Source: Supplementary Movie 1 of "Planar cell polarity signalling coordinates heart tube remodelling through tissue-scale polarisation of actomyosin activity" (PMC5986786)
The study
The authors ask how the simple linear heart tube of the zebrafish embryo is reshaped into chambers. They examine the shape, orientation and contacts of heart muscle cells, and test the role of non-canonical Wnt/planar cell polarity signalling using mutants and morpholinos.

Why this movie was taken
It is part of the basic description of the heart muscle layer, initially a single-layered epithelium, in a living, anaesthetised embryo mounted ventrally. The embryo is Tg(myl7:lck-EGFP), so membrane-tethered EGFP (shown in grey) outlines the heart muscle cells. It was injected with tnnt2a morpholino, which blocks the heartbeat and so suppresses motion artefacts; the authors caution that this probably alters the timing of events. Single panel, confocal, 26 to 31 hours post fertilisation, 19 frames; the frame interval is not stated and no clock is printed. Playback 5 frames per second. The white arrow and arrowhead were added by the authors to mark sites of interest. Scale bar 10 µm according to the movie description (the related figure legend gives 20 µm).

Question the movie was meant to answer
Do the contacts between neighbouring heart muscle cells stay the same or change over this period, and if they change, how?

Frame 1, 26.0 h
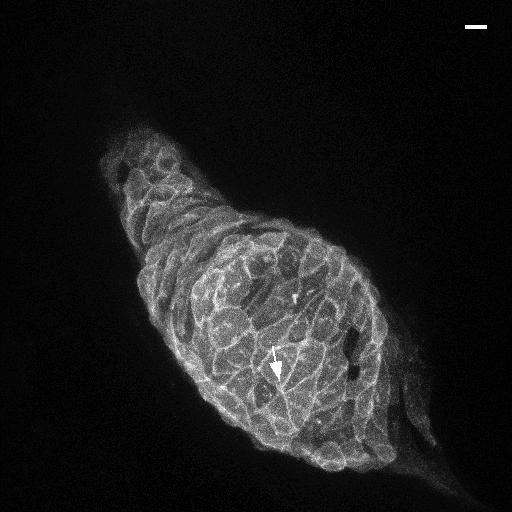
The zebrafish heart tube at this stage is a single-layered muscle epithelium around cardiac jelly and an inner endocardium, both unlabelled here. N-cadherin junctions hold cardiomyocytes together and link them to actomyosin, so in principle a contact can shorten, lengthen or be exchanged without breaching the sheet. The tube could become chambers through such neighbour exchange, or through cell-shape change, growth or addition of cells at its poles. Following individual contacts helps separate these, and Wnt/PCP signalling is a candidate for orienting junctional tension.

Without cardiac troponin T (tnnt2a), the sarcomeres cannot drive a beat. Any remodelling seen will therefore occur without contraction or the flow it generates, perhaps on an altered schedule.

At 26 h the tube is already uneven, with a narrow neck opening into a broad bulge; I would not assign chambers from this view alone. Membrane EGFP shows closely packed polygonal cells of varied size across the bulge, while cells near the neck are long and wrap around the tube, though curvature foreshortens some of them. Dimmer cells probably express less reporter, and the dark gaps near one flank may be unlabelled cells or breaks in the muscle layer. At the arrow five cells converge almost on one point: a dim cell, a broad and a narrow wedge that taper into it, and one cell each beneath the dim cell and the narrow wedge. Three cells normally share a vertex, so this rosette-like contact could be an exchange caught midway, but one frame cannot show whether it is forming, resolving or stable.

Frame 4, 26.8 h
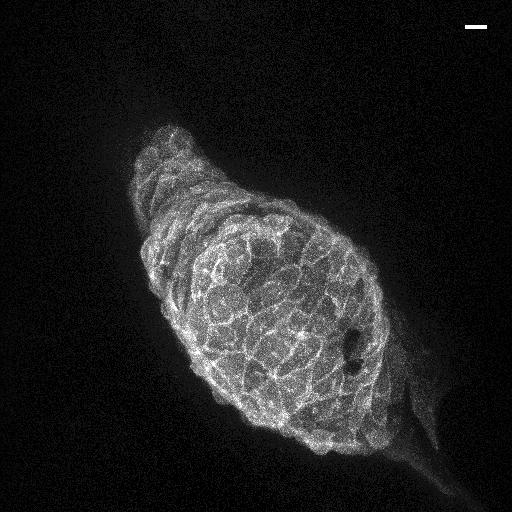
The muscle sheet keeps its overall continuity, and the five cells at the arrow site still converge. Known from other epithelia: contacts can shrink until four, five or more cells share one point, a rosette, which can stall before it resolves by growing new contacts (PMC11500814). Here the rosette-like meeting point persists through 26.8 h. Both wedges still taper into it beside the dim cell, and the narrow wedge's two borders come within about 2 µm of each other at its tip. No new contact separates the five cells, so the vertex is holding, for close to an hour so far, rather than passing quickly through an exchange. Junctional tension balanced around the point could hold it, though nothing here reports tension.

A second bright junction, at the other end of the border between the two wedges, becomes more compact, but the cells around it are the same.

The large rounded cell nearby stays recognisable, so the bulge is not being reshuffled wholesale. The neck looks shorter and the bulge rounder; tilting of the heart could explain this, so it is not evidence of tissue shortening. The flank gaps persist, which does not distinguish unlabelled cells from true breaks.

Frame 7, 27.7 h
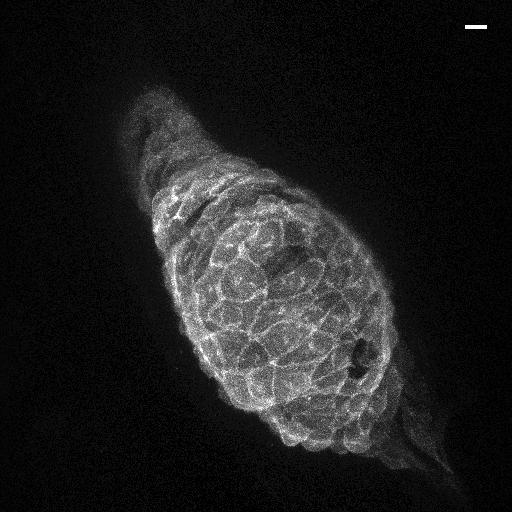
Heart muscle cells around the arrow site pull in, if anything, towards a tighter shared point while the sheet around them stays joined. The two borders of the narrow wedge now meet within 1–2 µm at a compact bright vertex, with the dim cell, the broad wedge and the two cells below still converging there. The broad wedge fills out and becomes rounder above it. The rosette-like contact has thus lasted from 26.0 to 27.7 h without resolving; slow turnover of N-cadherin junctions or balanced actomyosin pull could explain this, but neither is imaged.

At the other end of the border between the wedges, the bright junction spreads into a short streak at 27.4 h and is compact again at 27.7 h. The same cells surround it, so this is not a new contact. A rounded outline now stands out in the wide end of the narrow wedge. Its inner side is only a partial arc, so it may be the bulging body of that cell rather than a separate one.

The large round cell keeps its place. The neck lengthens again and dims while the bulge narrows, which supports my earlier view that tilt contributes. Faint label now appears within the flank gap, hinting at a dim cell there, though rotation could also bring one into view.

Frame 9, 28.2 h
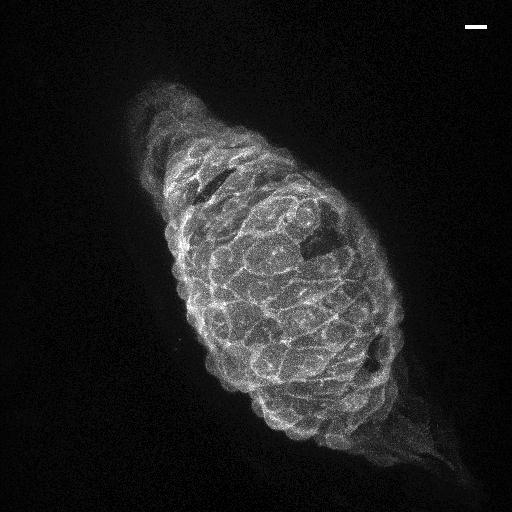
Heart muscle cells keep changing shape, but most contacts I can follow survive this interval. The large round cell stretches into an oval across the bulge, mostly by 27.9 h. The heart is rolling at the same time, so changing view angle may explain part of this. It stays beside the dark patch and the oval cell, so here shape changes without a clear neighbour swap, perhaps because surrounding cells pull on it. The five cells at the arrow site also remain together: the narrow wedge still tapers to a tip about 2 µm across beside the dim cell, so the rosette-like contact is held rather than resolved.

The heart appears to roll about its long axis: neck cells come into fuller view as the flank gaps narrow toward the edge. The neck slit's widening is therefore ambiguous. The mid-bulge patch darkens and gains angular edges fitted to its neighbours, consistent with a weakly labelled cell sharing borders, though a true opening remains possible.

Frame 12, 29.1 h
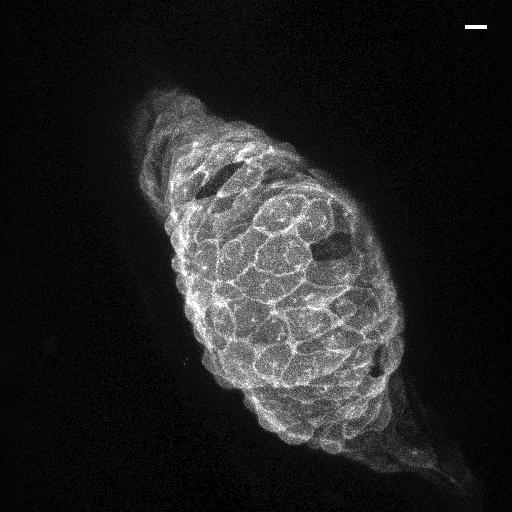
Heart muscle cells in the bulge keep adjusting the lengths of their contacts, while the neighbour relationships I can follow largely persist. The large oval cell becomes more angular but stays between the dark patch, the elongating cell on its other side and a broad cell beneath. That broad cell shows a clearer, continuous outline by 28.8 h. The multi-border junction at its lower tip persists through 29.1 h. So does the arrow site's separate five-cell vertex, on the far side of the dim cell: the narrow wedge still ends there, its borders 2–3 µm apart, so this rosette-like contact has lasted three hours without visibly resolving. Balanced actomyosin tension around the vertex could hold it, though this movie does not measure tension.

The rounded cell beside the dark patch appears broader, and the patch becomes nearly rectangular, with faint signal and straight edges shared with neighbours. This strengthens the case for a weakly labelled muscle cell rather than a hole. The neck slit widens progressively, but the heart is still rolling, as more cells appear along one flank, so real opening remains uncertain. Small rings inside several cells are probably internal membrane, not new cell borders.

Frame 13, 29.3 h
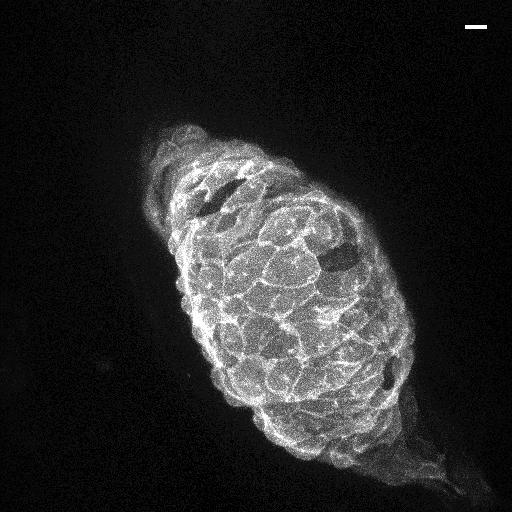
Heart muscle cells in the bulge mostly keep the same neighbours over this short interval while adjusting the shape of their shared borders. The large oval cell becomes more trapezoidal and still touches the same cells around it, including the dark patch along a short edge. Its border with the rounded cell looks straighter and slightly longer, and that cell becomes more angular. This fits a small shift in junctional tension without a contact being lost, but the far end of the tube is also foreshortened as the heart pitches, so part of it is probably viewing angle.

The ring inside the large cell has largely dissolved while its outer border stays intact, which supports internal membrane rather than a new cell boundary. The dark patch tapers with its neighbours and retains faint signal, again like a weakly labelled cell. The neck slit has stopped widening, so progressive opening of the sheet gains no support. At the arrow site the compact five-cell vertex loosens: the narrow wedge's two borders now end at separate, blurred points about 3 µm apart. This may be the first sign of the rosette resolving, but one blurred frame cannot establish it.

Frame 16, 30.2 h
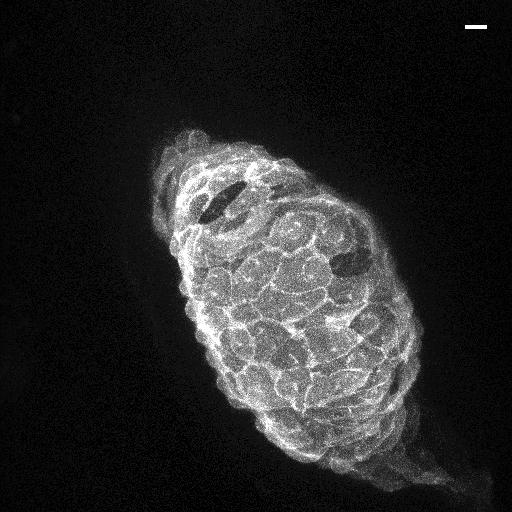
The five-cell contact at the arrow site begins to open while heart muscle cells elsewhere in the bulge keep their neighbours. The end of the narrow wedge, pointed until 29.1 h, becomes blunt: from 29.6 to 30.2 h its upper and lower borders run to two separate junctions about 4 µm apart, one beside the dim cell and the broad wedge, the other against the two cells below. A short edge is therefore emerging between the wedge and the cells it faces across the old meeting point, as expected when a rosette resolves by growing a new contact. It supports the loosening seen at 29.3 h. The edge is small and blurred, so the exchange is not yet complete.

The large oval cell, by contrast, keeps its recognisable neighbours, and its edge with the weakly labelled cell stays about the same length, 7–9 µm. Its upper end also stays in contact with the two cells above it, while the border between those two straightens.

The broad cell beneath loses its ring by 29.6 h and keeps one continuous outline. Rings appear, fade and reappear inside the large cell, which again suggests internal membrane rather than division or new contacts. The flank gap narrows toward the edge, probably through rolling, while the neck slit persists without clear further opening.

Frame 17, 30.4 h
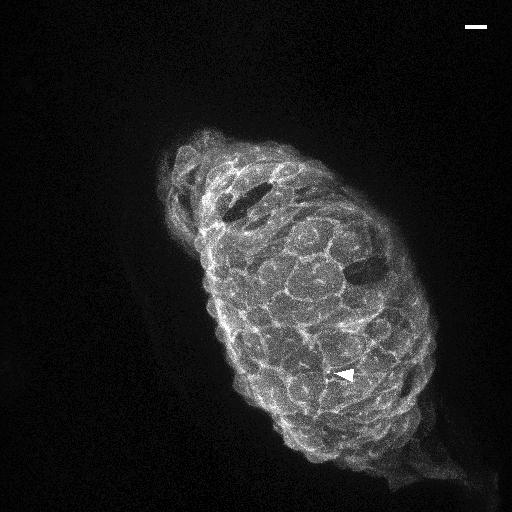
The narrow wedge's new edge at the former five-cell meeting point persists and slightly lengthens, and the arrowhead now marks it. By the dim cell, the two wedges and the cells below, this is the site the arrow marked at 26.0 h. The two closely spaced bright points beside the arrowhead are the junctions at either end of the wedge's blunt end, now a little over 4 µm apart. The upper one lies against the dim cell and the broad wedge; the lower one is where the two cells below meet the wedge. This fits a rosette resolving, with the cell beneath the narrow wedge being separated from the dim cell and the broad wedge. The change from 30.2 h alone is close to the noise, but it continues the opening that began at about 29.3 h. What lengthens the edge, tension in the neighbours or new adhesion, cannot be read here.

The large oval cell still touches the two cells above it, the broad cell beneath and the weakly labelled cell, so its shape changes without neighbour loss. The whole heart has moved and tilted, exposing more folds at the neck end, while the neck slit stays about the same length, so it still gives no evidence of tissue opening.

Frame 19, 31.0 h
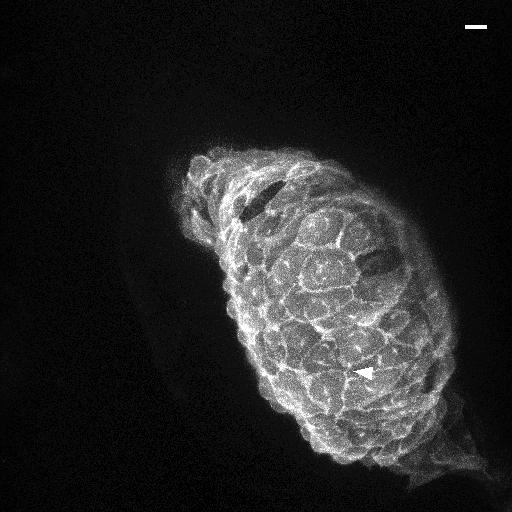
The rosette-like contact has resolved by the end of the movie: the narrow wedge now has a clear edge where five cells once met. At 30.7 and 31.0 h its upper and lower borders end at junctions roughly 7 µm apart, against 1–3 µm while the point was held, and membrane is visible between them. The border between the dim cell and the cell below it appears to meet this edge partway, so the wedge has gained a contact with that cell and probably a shorter one with the dim cell. The cell beneath the wedge no longer reaches the dim cell or the broad wedge. The border between the two cells below keeps its length, so stretching of the whole view does not explain the change. The arrowhead covers part of the wedge, and curvature leaves exact lengths uncertain.

The large cell flattens along its lower side while keeping its contacts with the two cells above, the broad cell beneath and the weakly labelled cell. That dark cell now shows streaks of signal, although membrane seen through it could contribute.

Over the movie, one multicellular contact is held for about three hours and then resolves over one to two, without beating, while many neighbours stay together. One site cannot say whether Wnt/PCP orients such changes.

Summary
The heart muscle sheet remodels as a connected epithelium: N-cadherin junctions should hold it together while actomyosin alters individual contacts (known from other work, not imaged here). It did this without a heartbeat. At 26.0 h, polygonal cells cover the bulge and long cells wrap the neck. At the arrow five cells converge almost on one point: a dim cell, a broad and a narrow wedge, and two cells below. This rosette-like contact holds to 29.1 h, with the narrow wedge's borders only 1–3 µm apart at its tip. From about 29.3 h the tip turns blunt, and its borders end about 4 µm apart by 30.2 h and roughly 7 µm apart by 30.7–31.0 h. The arrowhead marks this same site.

From 27.7 to 31.0 h, the large round cell stretches and becomes angular but keeps the neighbours I can follow. The heart also rolls and pitches throughout, so apparent changes in neck length and tissue outline are unreliable.

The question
Contacts change, at least locally. The five-cell contact resolves by growing a new edge between the narrow wedge and the cell below the dim cell, probably with a shorter one to the dim cell itself. The cell beneath the wedge is thereby parted from the dim cell and the broad wedge. Neighbour relationships are thus remodelled within an intact sheet, after a long hold and over one to two hours. Many other contacts stay the same: the large cell keeps its neighbours, and the bright junction between the wedges' upper ends keeps the cells around it. The arrowhead, blurred borders and curvature leave the exact edge lengths uncertain. How the five-cell point formed is not shown. One site in one heart cannot give the frequency or orientation of such exchanges, or their dependence on tension or Wnt/PCP.

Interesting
1. The large cell on the bulge appears broader at 31.0 h than at 26.0 h, about 1.6-fold in projected area. It may be flattening or growing as the chamber expands without beating. Confidence is low to moderate because its viewing angle changes. Three-dimensional surface area and cell volume, measured with and without tnnt2a morpholino, would separate these possibilities.

2. A dark, sharply bounded slit lies among the neck cells from 27.7 h, widens in view by 29.1 h and persists. It could be an unlabelled muscle cell, a fold or a true gap. I am confident it persists, but not of its identity. A ubiquitous membrane marker with N-cadherin staining would distinguish them.

3. Membrane rings appear and fade inside several cells (29.1–30.2 h) while outer borders persist. They could reflect endocytic or Golgi membrane, or surface bulges seen in projection. Confidence that they are not new cell borders is moderate. Faster optical sections with organelle and nuclear markers would test this, along with uninjected controls for morpholino effects.

